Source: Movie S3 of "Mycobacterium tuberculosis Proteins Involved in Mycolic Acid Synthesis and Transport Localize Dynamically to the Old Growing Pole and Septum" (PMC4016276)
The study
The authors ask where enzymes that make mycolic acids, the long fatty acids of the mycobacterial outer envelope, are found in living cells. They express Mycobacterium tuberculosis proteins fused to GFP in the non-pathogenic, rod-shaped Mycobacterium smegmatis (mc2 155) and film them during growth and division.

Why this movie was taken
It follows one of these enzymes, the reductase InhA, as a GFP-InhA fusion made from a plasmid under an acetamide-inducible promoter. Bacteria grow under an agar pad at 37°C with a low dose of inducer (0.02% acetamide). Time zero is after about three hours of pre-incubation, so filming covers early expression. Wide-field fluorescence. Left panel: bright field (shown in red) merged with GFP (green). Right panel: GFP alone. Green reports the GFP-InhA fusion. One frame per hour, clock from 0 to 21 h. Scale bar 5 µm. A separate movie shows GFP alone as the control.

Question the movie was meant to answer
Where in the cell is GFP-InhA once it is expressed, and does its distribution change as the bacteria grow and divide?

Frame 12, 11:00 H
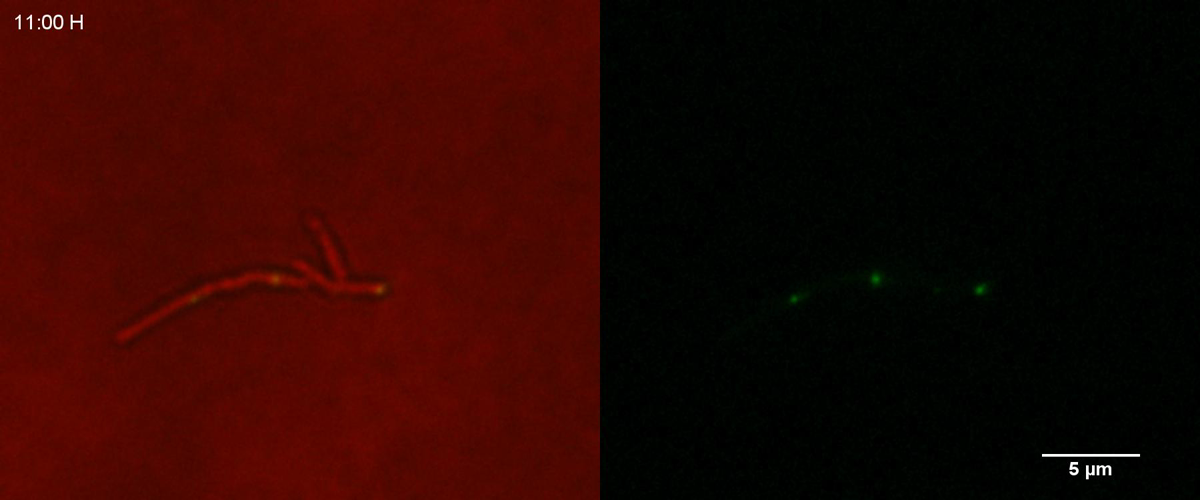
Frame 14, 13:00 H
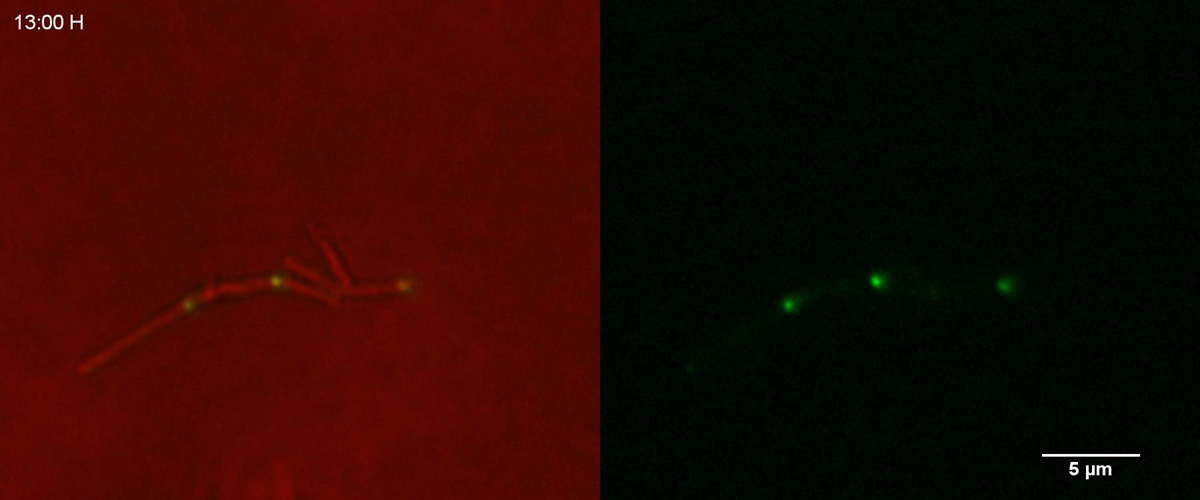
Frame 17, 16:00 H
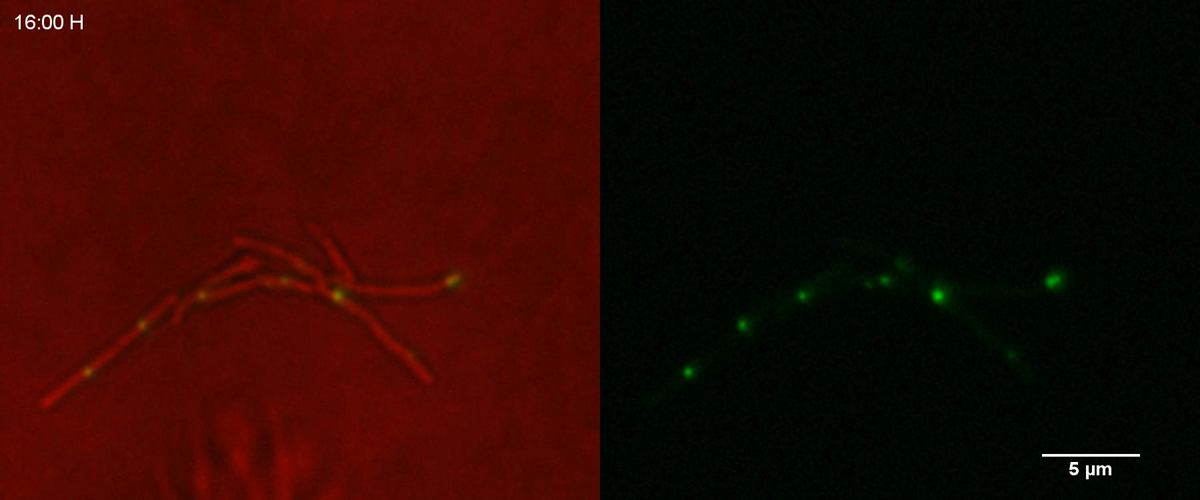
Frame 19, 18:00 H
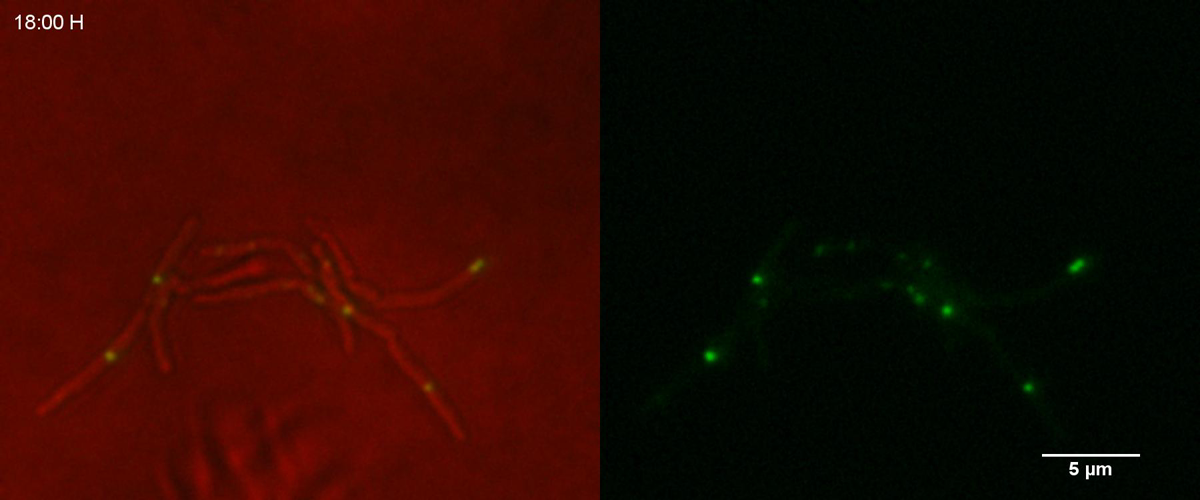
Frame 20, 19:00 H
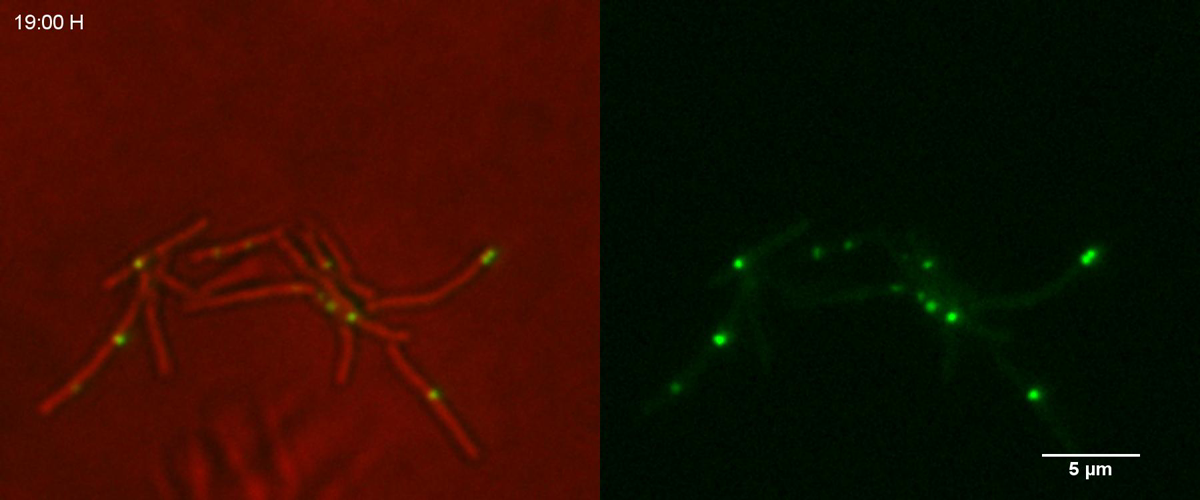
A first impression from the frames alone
One GFP-InhA focus stays at a pole for about twelve hours while other tips go unlabelled. Seen: from 09:00 to 21:00 a bright focus stays at this cell's tip, although the outermost tips elsewhere advance beyond their foci. Late in the movie a weak focus behind it falls back from about 6 to 7 µm, which fits wall added at or just behind the labelled pole. Inference: poles of one lineage may differ in their ability to retain InhA, perhaps by age or by bound FAS-II partners. Pole age alone does not explain it, because the free end of the longer daughter, probably also an old pole, kept no focus. A polar aggregate carried passively is the main alternative.

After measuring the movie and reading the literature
One enzyme spot stays at one growing tip
In one small colony of mycobacteria, a bright spot of the envelope-making enzyme InhA stayed at one cell end for about 15 hours and moved out with it as that end grew, while the two other outer ends that could be followed grew at 0.8 to 1 µm per hour without a spot at their tips.

Mycobacteria elongate at their ends, and the source paper places mycolic-acid enzymes at the septum and the old growing pole. The claim tested is that one GFP-InhA focus stays at one tip for about twelve hours while other tips go unlabelled.

First, the limits. This is one colony filmed hourly with an ectopic fusion. The tests that would decide mechanism, bleaching, an aggregate marker and pulse-labelled wall, cannot be run on these files.

The observation is confirmed, as 1 of 3 outer tips. The focus is present from 06:00 to 21:00 and from 09:00 stays 0.13-0.68 µm from the tip. The other two tips outgrow their nearest foci at 0.76-1.05 µm per hour, with tip signal no higher than the cell body. Among visible ends picked by eye, one carries a bright focus: 1 of 7, 1 of 8 and 1 of 9 at 16:00, 18:00 and 21:00. The labelled pole does grow: its focus splits at 08:00-09:00 and the distance to the part left behind rises from 1.16 to 2.59 µm in three hours. That is slower than the unlabelled tips at that time.

The interpretation is partly supported. Poles do differ, but the labelled pole was probably the newer one when the focus formed. In one cell, the V side stayed near 4 µm from a kink at 05:00-07:00 while the far tip advanced by about 1 µm per hour. A still new pole that later takes off is known biology. But this gives no general rule: 8 of 9 ends at 21:00, many young, have no focus, and the longer daughter's new end left its nearby focus behind.

S8 repeats part of this: a septal focus becomes two, on 2 sister ends, and stays at those tips. The contrast with Wag31 poles is weaker than I first stated. The brightest InhA foci are not at the Wag31-bright ends, yet 3 of 7 Wag31 poles have weak GFP enrichment in late frames, in the direction the authors report, and their static co-localisation is 94%. GFP-MabA labels many tips; GFP alone makes no foci.

The paper already says S3 foci are first septal and then settle at one preferential pole, and its polar index of 64% implies many cells without polar foci. What remains new is small: measured growth of two tips without InhA foci. A passive body carried at the tip remains possible; the fusion's activity concerns the whole pool, not this focus.

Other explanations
1) Passive aggregate or inclusion carried at the tip (about 35%; can overlap with the best explanation).
For: compact, only accumulates, foci left on flanks by other tips, plasmid expression.
Against: a focus splits in S3 and one becomes two in S8; the GFP-InhA pool is active (inhA-ts rescue at 42°C, isoniazid tolerance; Fig 6C-D), which does not test the focus itself. Not excluded; the needed tests cannot be run on these files.

2) Old-pole recruitment with Wag31, the paper's model (about 10% for this contrast).
For: the labelled pole is the old pole of the shorter daughter after its division; 94% co-localisation for InhA in static cells; weak GFP enrichment at 3 of 7 Wag31 poles in late S8 frames, and weak Wag31 (14-35 units) at the brightest S8 foci.
Against: the old left tip in S3 grows with no focus; the brightest S8 foci (up to 234) are not at Wag31-bright ends (GFP there 7-36). Bleed-through into GFP was not calibrated.

3) Pole pushed, not growing (about 4%). Against: separation 1.16 to 2.59 µm while the daughter's other end moves the opposite way, f10-13.

4) Imaging artefact (about 1%). Against: labelled and unlabelled tips read in the same frames by the same measure.

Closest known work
PMC4016276 (source; passages and Figs 2-6 read): nearest. Same movie, septal then one preferential pole. Left as new: only the measurement that 2 of 3 outer tips elongate at 0.8-1.05 µm/h with no InhA focus while the third carries one, and that the third was still before outgrowth.

PMC9118679 (passages read): EccA3-GFP at the old pole in 52 of 73 cells, 9 new pole, 11 mid-cell, one focus ending beside the pole. Same kind of unipolar focus with exceptions; different protein.

PMC6978421 (passages read): new poles lag before fast growth and Wag31 accumulates there first. Explains the still-then-growing pole; no InhA in the passages read.

PMC10148836 (passages read): MmpL3 and Wag31 prefer the old pole.

Abstract openings only: PMC5966378, PMC4109909, for the passive-body rival. One search for InhA localisation in live mycobacteria returned only enzymology and inhibitor papers.

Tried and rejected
My earlier statement that S8 Wag31 poles have only body-level GFP: withdrawn, 3 of 7 are weakly enriched late. A general young-pole rule: withdrawn, 8 of 9 ends at f22 are unlabelled. Elongation of the labelled S8 ends: not measured; its near-zero tip distances may also be shortened by the dark bright-field gap. Saturation and display: rejected. Pushing: rejected for f10-13. Late weak foci as wall marks: not accepted. Trace values at f11 (lower right) and f9 (right pole), and the f20 scale-bar reading, not used. Non-growing upper arm as sister control: rejected, dark and possibly dead. InhA unnecessary for growth: not claimed, native InhA is untagged.

